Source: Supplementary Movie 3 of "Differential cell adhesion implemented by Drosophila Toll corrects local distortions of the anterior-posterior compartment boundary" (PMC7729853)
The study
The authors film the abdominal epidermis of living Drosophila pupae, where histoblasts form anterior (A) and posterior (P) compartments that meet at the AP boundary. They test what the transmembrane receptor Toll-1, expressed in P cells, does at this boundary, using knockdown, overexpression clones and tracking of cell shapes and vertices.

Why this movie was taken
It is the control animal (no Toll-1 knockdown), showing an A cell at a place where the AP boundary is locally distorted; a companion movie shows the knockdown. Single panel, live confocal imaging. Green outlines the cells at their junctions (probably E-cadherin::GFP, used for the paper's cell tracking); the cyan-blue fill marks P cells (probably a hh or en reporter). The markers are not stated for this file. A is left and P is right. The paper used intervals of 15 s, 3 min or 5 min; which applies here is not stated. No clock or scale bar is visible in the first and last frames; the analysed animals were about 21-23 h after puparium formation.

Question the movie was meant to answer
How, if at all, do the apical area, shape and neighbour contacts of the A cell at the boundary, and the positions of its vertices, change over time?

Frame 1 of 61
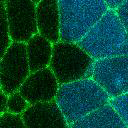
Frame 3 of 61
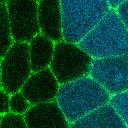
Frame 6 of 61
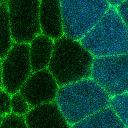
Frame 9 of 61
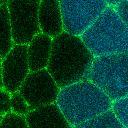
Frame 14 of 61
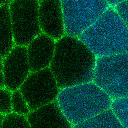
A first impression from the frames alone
The bulge flattens without net loss of A-cell apical area: the shape change persists while area pulses reverse. Seen: apical area rises and falls repeatedly (peaks near 12, 32, 48; troughs near 25, 39, 56) and ends close to its start. The cell nevertheless goes from about as wide as long, with a pointed P-side tip, to elongated along the border with a shallower bulge. Inference: pulses may be rectified into border shape through individual contacts and not through apical constriction, so local border correction may not need the A cell to shrink. Slow tissue-scale shear or drift of the A tissue could give the same net shape.

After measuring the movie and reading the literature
Bulging cell flattens without lasting loss of area
One cell bulging across a tissue border swells and shrinks three times and ends at its starting size, yet it becomes narrower, longer along the border and less protruding, as the source paper's own plots of this same cell already largely show.

One anterior cell bulges into posterior territory. Over three pulses its apical area returns to where it began, but its shape does not. The first reader's observation is right for this one cell. Segmenting all 61 frames gives area 1430 px at the start and 1445 px at the end, with peaks at frames 11, 32 and 49. Aspect ratio rises from 1.08 to 1.38, bulge depth falls from 31 to 21 px, and the share of outline touching posterior cells falls from 0.62 to 0.52. Frames of equal area have a shallower bulge later on. Three other segmentation settings agree.

The mechanism is not shown here. If pulses are rectified, border vertices should move out less than expected during expansions. Testing that in this cell found no bias: 0.02 um on average, 6 of 9 vertex-phases positive. Nine events are too few to refute it; the paper's pooled test in three cells per genotype does show it (Fig. 5f). Bulge depth also follows area within pulses (rho 0.65), and one contraction, frames 11-24, does most of the flattening. Local depth has no net change after frame 25. So lasting shrinkage is not needed, but transient contraction may be.

Shared stretching is a real rival. Eight nearby vertices account for 29% of the total elongation (17-45% leaving one out). They account for none of it in frames 2-24, but for all of it in frames 24-57. Because those vertices are neighbours, this is rough. The single knockdown cell pulses too, but loses area and becomes rounder; the vertex test there ran against the paper's trend and I do not rely on it.

None of this is new. Fig. 5c plots area and posterior-contact fraction of one anterior cell. Six area extrema of the movie fall on it at 15 s per frame, with area correlation 0.996, so the movie is its first half. Area returning while contact falls can be read from that plot. Supplementary Fig. 6g shows what looks like the same cell with its border vertex moving inwards as area pulses. The text cites Movie 3 for 'anisotropic cell shape change' and proposes that Toll-1 adhesion resists outward vertex movement. Fig. 2e-j reports the straightening of sharp angles. Ratcheted vertices under area oscillation were described earlier in the embryo (PMC6037471; PMC5589913).

Verdict: observation confirmed in 1 of 1 control cell, interpretation partly supported, already in the source paper.

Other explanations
(a) Tissue strain: for the whole movie 8 vertices not on the A cell predict aspect ratio 1.17 of 1.40, 29% of the log change (leave-one-out 17-45%); ending at frame 57, 22% (4-43%); frames 24-57 all of it; frames 2-24 none. So it is not sufficient overall but may explain the late elongation. The vertices are neighbours, not an independent field. Neighbours are mixed: Aw elongates (height/width 1.51 to 2.15), Aww, An2 and P2 do the reverse. Main cause 0.25. (b) P-neighbour growth: P3 area 1198 to 1520 px, P4 1635 to 1789, P2 nearly constant, but P2 and P3 meet the frame edge. Main cause 0.15. (c) Depth only follows area: rejected as full account by matched-area frames; true within pulses. (d) Segmentation or focus artefact: 0.02; three other settings and the authors' own trace agree.

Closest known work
Nearest: PMC7729853 (source, opened): same cell, same pulses, same falling gamma, same vertex-sliding explanation. Left as new: only aspect ratio, bulge depth, the inferred 15 s interval and a rough strain estimate. PMC6037471 (opened in passages): germband vertices slide in ratcheted steps under area oscillations; same idea, but intercalation in the embryo, and most shortening is in contraction. PMC5589913 (opened in passages): Rab35 ratchets interfaces; without it oscillations go on and steps reverse. PMC10022687, PMC11034934 (abstract openings only): boundary myosin/tension and boundary LRR receptors; no single-cell pulses mentioned there.

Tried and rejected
Segmentation artefact: rejected. Drift: at most about 4 px between sampled frames, cannot change area or shape. Depth simply follows area: rejected by matched areas. Tissue strain as full cause of the whole change: rejected; as cause of the late part: not rejected. Each pulse ratchets the shape: rejected. Delta-d test in this cell: no rectification detected, underpowered; vertices between A cells showed a larger departure from isotropic (0.09-0.16 um in expansion, opposite sign in contraction). The same test in Movie 4 gave inward excess in expansion too (1.2 px moving centroid, 1.9 px initial centroid, 8 vertex-phases), opposite to the paper's knockdown result; that cell drifts and blurs, so I do not rely on it. Methods say 'P cells' for the Fig. 5b selection where the legend says A cells.

